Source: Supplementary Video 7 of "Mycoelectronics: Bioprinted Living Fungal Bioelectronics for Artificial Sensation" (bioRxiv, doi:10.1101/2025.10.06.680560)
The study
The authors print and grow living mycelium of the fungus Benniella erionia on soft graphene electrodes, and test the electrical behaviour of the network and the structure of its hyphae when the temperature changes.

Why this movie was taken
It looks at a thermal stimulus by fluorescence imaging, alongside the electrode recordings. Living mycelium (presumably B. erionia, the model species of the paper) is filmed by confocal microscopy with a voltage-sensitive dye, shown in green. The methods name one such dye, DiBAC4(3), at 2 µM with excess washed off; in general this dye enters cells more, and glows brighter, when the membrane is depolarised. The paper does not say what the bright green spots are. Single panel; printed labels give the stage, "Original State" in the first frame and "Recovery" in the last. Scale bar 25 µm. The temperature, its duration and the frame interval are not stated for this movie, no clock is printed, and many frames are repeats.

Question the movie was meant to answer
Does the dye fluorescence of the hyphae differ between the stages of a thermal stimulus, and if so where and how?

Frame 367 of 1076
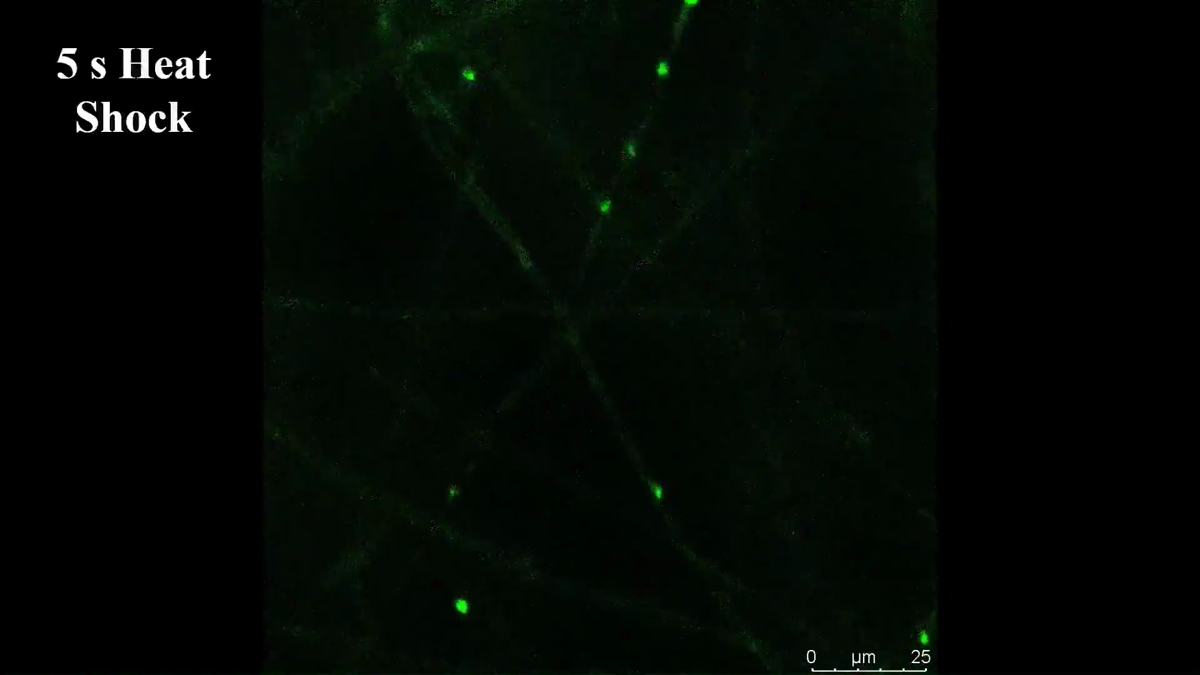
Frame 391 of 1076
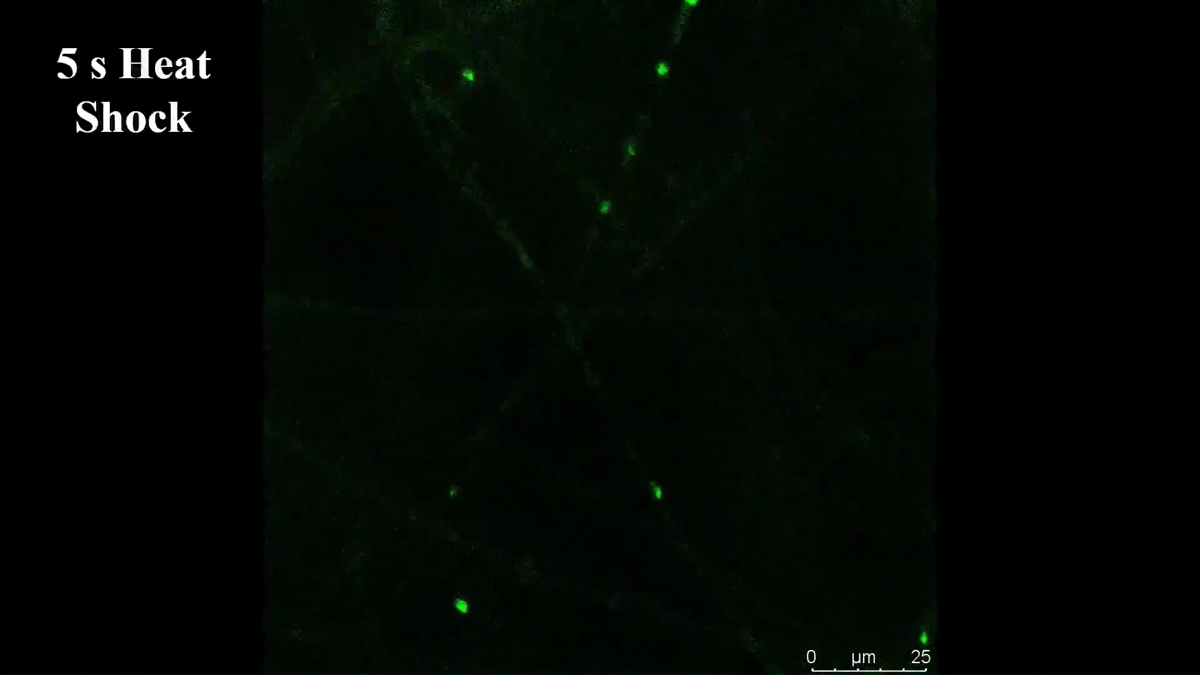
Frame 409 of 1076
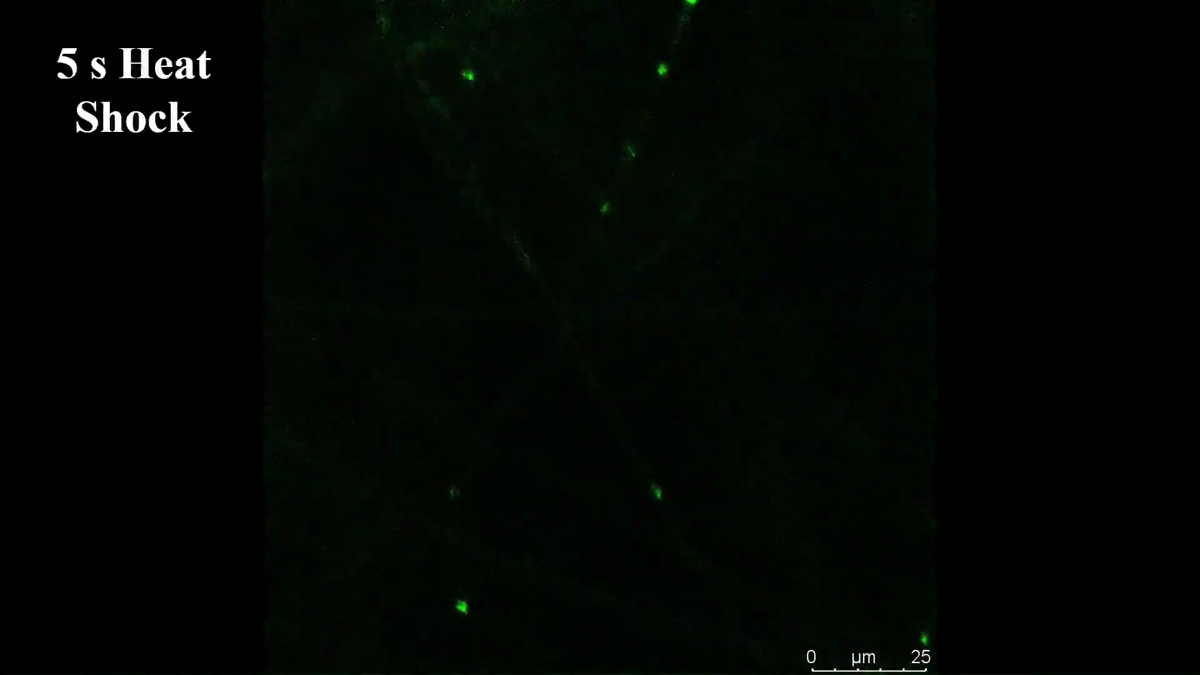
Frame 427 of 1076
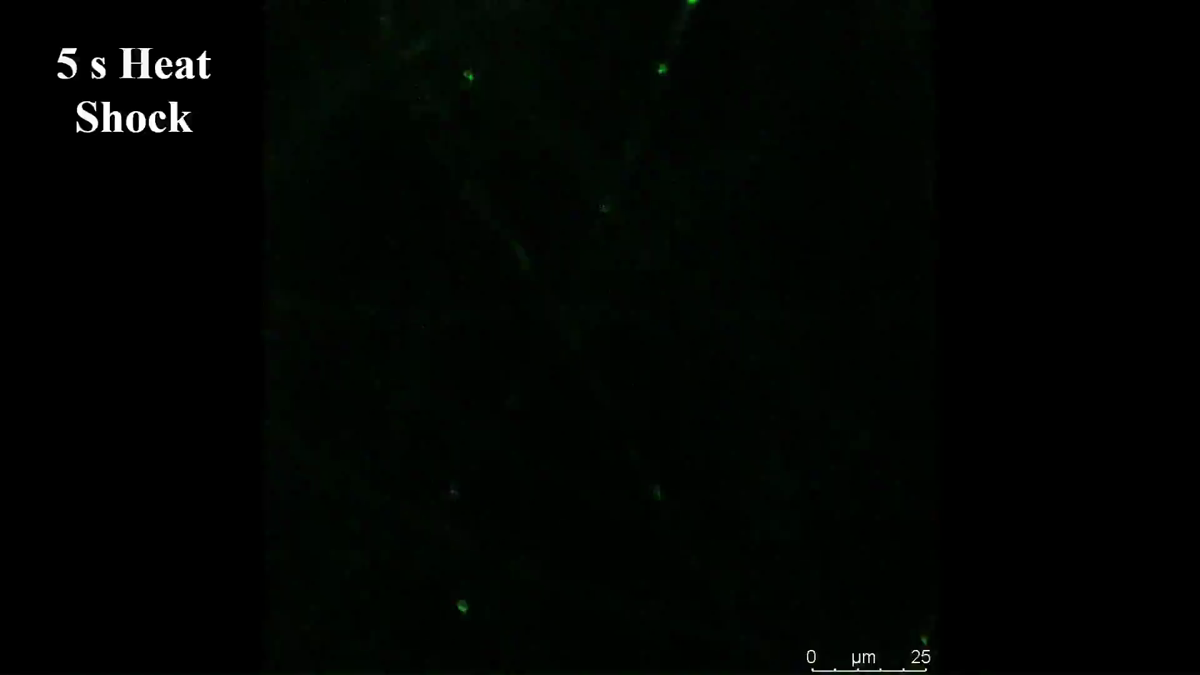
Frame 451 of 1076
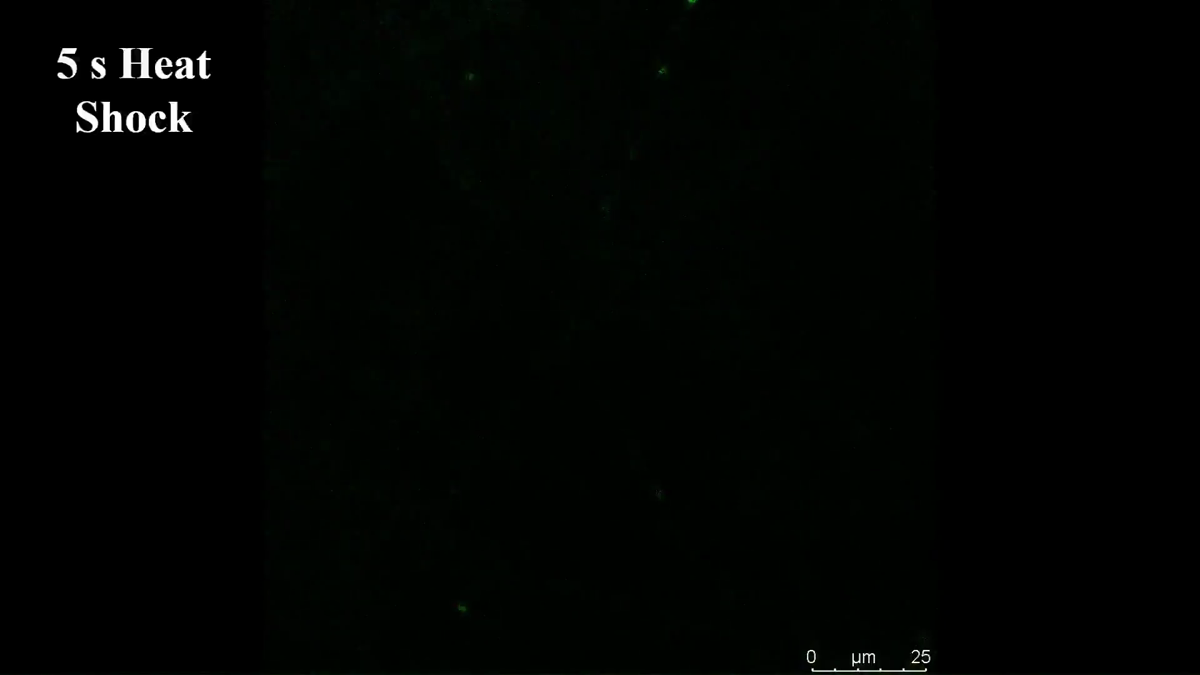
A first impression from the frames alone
Near-total, reversible loss of dye signal under the heat-shock label, shared by hyphae, spots and surroundings. The frames show signal falling almost to nothing by about 478 and returning in the same places from about 580-600. A voltage dye such as DiBAC4(3) should brighten on depolarisation. Hyperpolarisation should mainly empty cytoplasm and spare bound dye. The isolated spots act as rough internal controls: they fade and return too, although they sit on no obvious hypha. Inference: a common factor (axial movement of the sample, temperature effect on the dye, or light path) dominates, and any voltage response is hidden beneath it. Return of signal excludes irreversible bleaching as the main cause. If the fade were nevertheless physiological, it would be an unusually large response for this dye class.

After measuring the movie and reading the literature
Heat blackout in fungus movie is probably optical
In one movie of stained fungus, threads, bright spots and background all go dark under the heat label and return; the specimen also shifts and comes back unevenly, so movement out of the thin focal slice is a likelier cause than a voltage change, although depth was never measured.

Does warming change the membrane voltage of a living fungal network? Supplementary Video 7 seems to say so: the stained mycelium goes dark under the heat label and returns in recovery. This is one field and one heating event, with no focus readout, z-stack, second dye or dead-mycelium dye control, so the cause cannot be measured directly.

The observation holds. Mean green falls from 10.9 to a floor of 1.65 and returns to about 10. Spots, hyphae and gaps have each lost about 90% by frame 451. All 7 tracked spots fade and return, including both that lie off a clear hypha.

That sharing counts against voltage as the main cause. Dye expelled from hyphae should not darken the gaps between them. In yeast, the same dye fell about 25% over 20 minutes in a response interpreted as hyperpolarisation.

The reader's inferred common factor is only partly right. Two near-equal spots keep 36% and 19% at frame 427. Applying one scaling, with or without black-level subtraction, to pre-heat frames leaves all 7 spots equal within 0.03. Regional differences repeat across fade and recovery (rho 0.63-0.64, 20 regions), and remain when the image is bright again. Signal returns from left to right.

The specimen moves too, but less cleanly than I first wrote. A slow vertical drift was present before heating in 7 of 7 spots; it clearly quickens during the fade in 5 of 7. Horizontal drift reverses in 7 of 7 by recovery. The overlay scale bar stays put.

My best inference, at about 65%, is that heating moved and tilted the specimen out of the confocal section. Thermal focus drift is a reported hazard of heated confocal samples. Against it, spots shrink rather than blur, fine contrast is not lost, no other layer appears in the dark, and the fade is nearly simultaneous in 25 of 25 blocks. A disturbed light path is the main rival (18%); voltage or dye release as main cause is about 8%.

The authors already plot the dip in Fig. S15 and describe it as a fluorescence change with temperature. The passages read contain no background or focus check. Neither other movie opened has dye fluorescence, so repetition is untested.

What remains is a caution: this movie alone does not establish a voltage response. Heating with z-stacks and a voltage-insensitive stain would decide.

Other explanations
1. Light-path disturbance (condensation, bubble, immersion film, thermal lens): about 18%. For: field-wide, gaps included, no blur, near-simultaneous fade in 25 of 25 blocks. Against: nearby structures differ, spot pair differs twofold. A patchy obstruction clearing left to right could explain the recovery front.
2. Hyperpolarisation or dye release as main cause: about 8%. For: sign fits DiBAC4(3), reversible, and differences between hyphae could be physiological. Against: 2 of 2 off-hypha spots and gaps fade too; dye leaving cells should not darken the gaps; the fungal DiBAC4(3) case I read fell about 25% in 20 min.
3. Dye dimmer or less bound when warm: about 4%. A loss over 90% exceeds usual thermal quenching (established knowledge; a check found no measurement for this dye); not tested.
4. Gain, laser or editing change: about 4%. Uniform scaling or threshold fails to reproduce spot differences. Black-level subtraction at low signal does raise regional CV to 0.20, so low-signal regional spread alone is weak.
5. Bleaching: about 1%; signal returns.

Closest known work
Nearest opened: PMC11760603 (passages), heating devices for confocal imaging; same: heated live confocal samples and focus drift from thermal expansion; differs: plants, no voltage dye, no blackout in the passages read. Left as new: only the specific check that this movie's dip is shared by background and accompanied by movement.
PMC11323469 (passages): DiBAC4(3) in yeast, about 25% fall over 20 min after a 2.5 s electric shock; same dye and sign, different stimulus, size and speed.
PMC9991499 (passages): local laser heat shock of Aspergillus hyphae with a calcium sensor; differs in readout.
PMC6518178 (not opened; abstract): Candida membrane potential with another dye.

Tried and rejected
Common multiplier or threshold: fails for spots. Saturation as cause of spot differences: the compared pair is at most 0.4% saturated. Simple blur: not seen. Front during fade: not seen. My first statement that movement starts with heating: withdrawn; y drift predates it. Early whole-field registration showed only about 0.3 px in the fade, less than spot tracking. Video 6 sharpness jumps periodically with sampling, not used; Video 5 wrong scale.

